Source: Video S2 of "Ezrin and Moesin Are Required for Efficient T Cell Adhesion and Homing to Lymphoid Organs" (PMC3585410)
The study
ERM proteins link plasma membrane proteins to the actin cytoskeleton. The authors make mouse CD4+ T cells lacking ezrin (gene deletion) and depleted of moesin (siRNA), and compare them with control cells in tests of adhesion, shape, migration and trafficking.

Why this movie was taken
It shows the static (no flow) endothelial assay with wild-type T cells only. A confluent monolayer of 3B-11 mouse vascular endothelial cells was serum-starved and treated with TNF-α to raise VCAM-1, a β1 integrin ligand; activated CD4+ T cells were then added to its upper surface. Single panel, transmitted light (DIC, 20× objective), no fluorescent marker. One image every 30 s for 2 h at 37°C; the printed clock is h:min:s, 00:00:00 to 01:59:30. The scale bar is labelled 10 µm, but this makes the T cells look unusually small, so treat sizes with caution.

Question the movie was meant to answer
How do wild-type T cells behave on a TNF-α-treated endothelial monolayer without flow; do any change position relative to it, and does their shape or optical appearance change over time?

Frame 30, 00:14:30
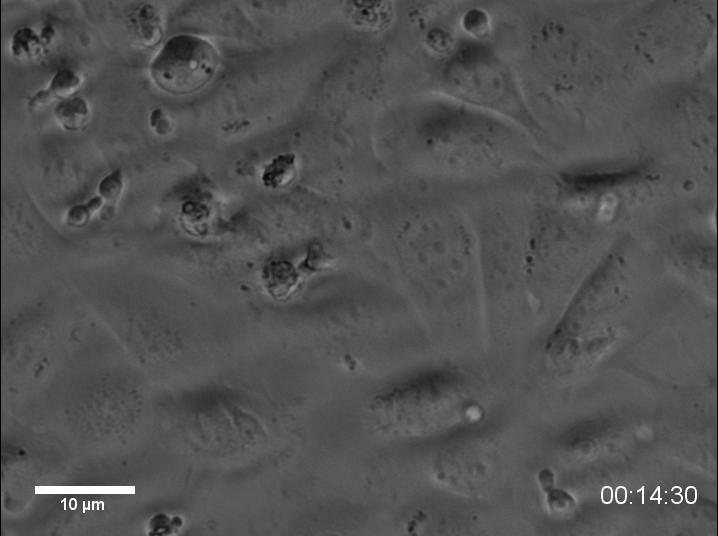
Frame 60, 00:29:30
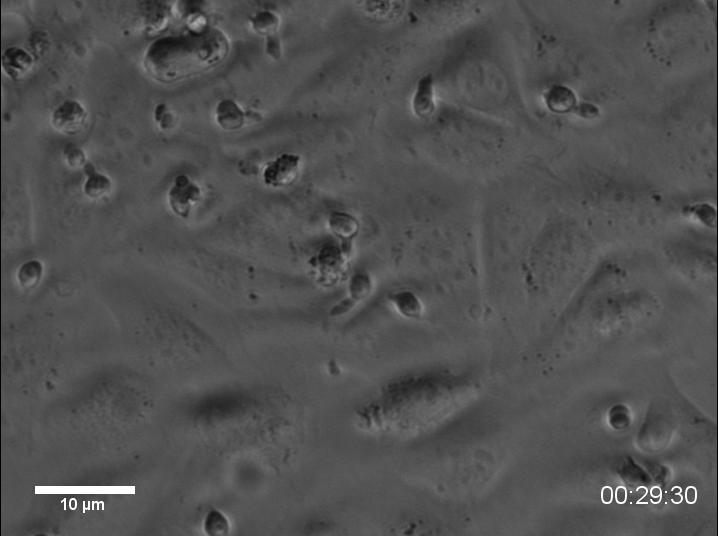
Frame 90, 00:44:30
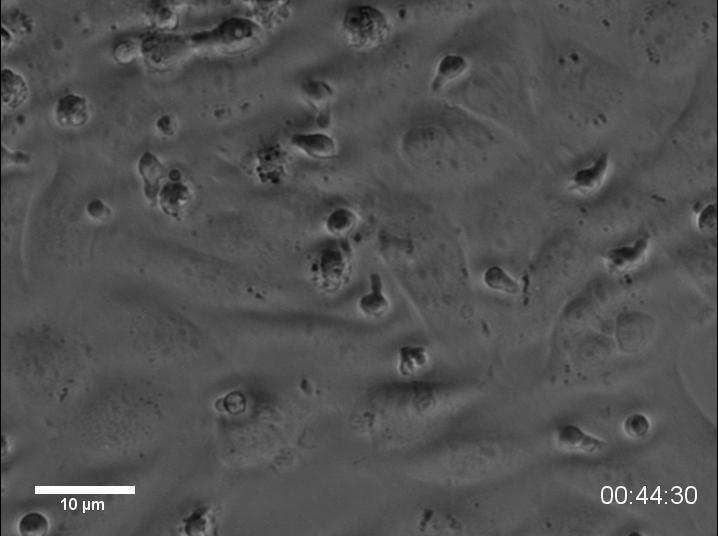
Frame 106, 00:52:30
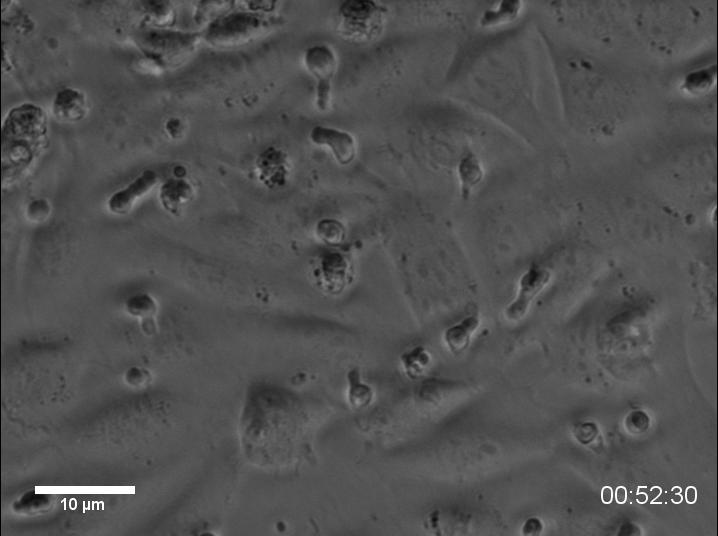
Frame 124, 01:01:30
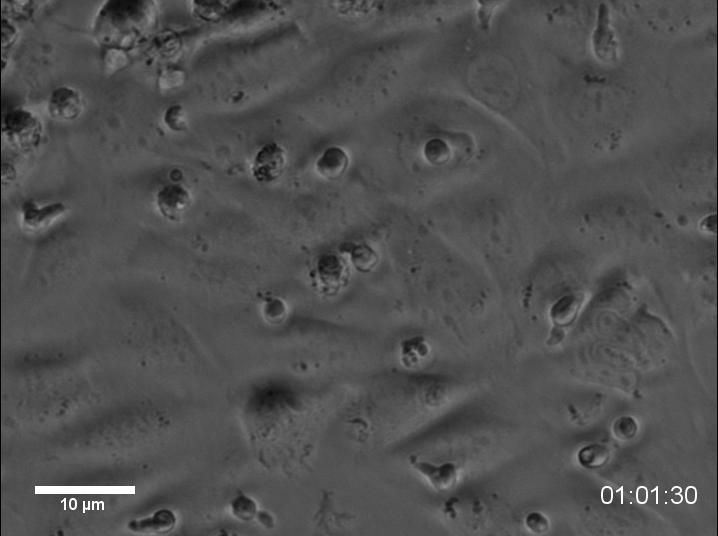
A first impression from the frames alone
One endothelial cell repeatedly takes in T cells and collects a crowd beneath it. Frames: two flattened T cells enter this cell's area by about 00:10:30 and a third by 00:34:30. Three more lose their sharp outline at its borders at 00:47:00-00:48:30, 00:59:30-01:01:00 and 01:02:00-01:03:30. Only one other fairly clear entry (upper centre, 00:40) is seen in the rest of the field, apart from the early left-hand cell. Established: leukocytes in other systems reuse preferred exit sites. Inference: this cell may have weak junctions, a local ligand or chemokine, or borders loosened by the first crossers. Entries through several sides of one cell suggest a property of the whole cell, not a single pore.

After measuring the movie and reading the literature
T cells gather beneath one endothelial cell
In one field of blood-vessel lining cells, six T cells were seen to end up beneath the same lining cell (five slipping in at or near its edges, one crawling in from under a neighbour), and the group there lasted about 70 minutes before breaking up; whether that cell truly attracts T cells is not shown.

T cells that cross an endothelial layer must find an exit and then move in the narrow space below. In DIC, a T cell on top has a bright halo and dark body; one below is flat and faint. The paper uses this criterion, and others checked it with interference reflection.

First, what could not be shown. A preferred entry cell needs many fields, a clear excess over chance, and labels for junctions and adhesion. There is one field and no label. The chance test is marginal: 5 of 10 scored entries lie in a disc with 2% of T cell presence, P=0.035 after allowing for choosing the best disc, but 0.24 if five entries were missed. Since the paper reports about half of T cells crossing, misses are likely.

What is seen is still striking. Two T cells flatten to the right of a granular endothelial cell at frames 16-19, one at its top at 95-98, one at its upper right at 120-123 and one at its left at 124-127. A sixth was already beneath the layer and crawled in from under a neighbour; the first reader counted it as an entry. Flat outlines increase from two to about five. The group lasts about 70 minutes, though no single T cell could be followed throughout. Drift is small and focus steady.

The first reader also understated entries elsewhere: about five, including two at one lower-centre cell. Flat outlines also linger under an upper-centre and a top cell, so this cell may differ only in degree.

At frames 162-172 the group breaks up while the endothelial body shrinks to a dark patch. At least three flat cells move off; the rest were not tracked. Whether T cells harmed the cell or its detachment freed them is unknown.

Evidence against: in the flow movie two crossed T cells met for only five to six minutes, so lasting gathering repeated in 0 of 1 movie. The texture measure rose at another cell too and stayed high after the group left.

Figure 6A appears to use the first two entries at this cell as its example of diapedesis; the passages read do not mention repeated use, gathering or break-up. The nearest paper, PMC5810271, has T cells entering where focal adhesions are sparse and following one another below. What remains new is one instance of a lasting group beneath one cell and its break-up; its cause is untested.

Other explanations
These overlap and do not sum to 100%.
1. Chance clustering of entries: about 40%. For: P=0.24 with five missed entries, and the paper reports about 50% of T cells crossing, more than I scored, so misses are likely. Against: 2% local T cell presence; chance entry does not explain the lasting group.
2. Retention or gathering below with no preferred entry: about 35%. For: one member came from under a neighbour; other cells also show flat outlines. Against: five entries near its borders.
3. Loosely attached or failing endothelial cell, perhaps injured by T cells: about 30%. For: its body shrinks as the group leaves. Against: it looked spread when the first T cells entered; no death marker.
4. Whole-cell ligand or chemokine difference: about 15%; untested.
5. Folds, or T cells spread on top: under 7%. Against: T cells followed from refractile to flat; loss of the DIC shadow was checked by interference reflection in PMC4800500 and PMC5810271. No z-stack here.
6. Uptake into the endothelial cell: about 3%; one T cell travelled from beneath a neighbour and flat motile cells left.

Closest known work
NEAREST, opened: PMC5810271. T cells crossing bEnd.3 cells enter where near-junction focal adhesions are sparse, flatten, slow down, and several follow one track. Same: T cells, flat form, shared route. Differs: flow, other cell line, and the passages read describe no group lasting about 70 min under one cell. What is left as new: one instance of a lasting group under one cell, joined from above and below, that breaks up as that cell shrinks.
Also opened:
- PMC4800500: T cells roam around lamin-depleted endothelial nuclei but pass normal ones smoothly. Differs: single T cells, manipulated nuclei.
- PMC9827561: neutrophil exit sites cluster against random spots; ICAM-1-high cells. Differs: neutrophils, ICAM-1; 3B-11 is said to lack beta-2 ligands.
- PMC8437435: neutrophils pass under the one cell with a junctional protrusion; others follow. Differs: neutrophils, flow.
- PMC9715433: T and B cell hot spots in lymph node venules in vivo.
Abstract only: PMC10407253, PMC8167051, PMC8121105, PMC8835708.

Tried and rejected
Automated tracking as a full list of entries: links break often (764 tracks), so track ends were only candidates checked by eye; the top-left corner was left out of the second review. Texture as a T cell count: rejected, because it also rises at a lower-left cell and stays high after the group leaves. The uncorrected local P (8e-7) is rejected because the disc was chosen after seeing the data. Physical distances are not given because the scale bar is doubtful. Folds rejected by following T cells.

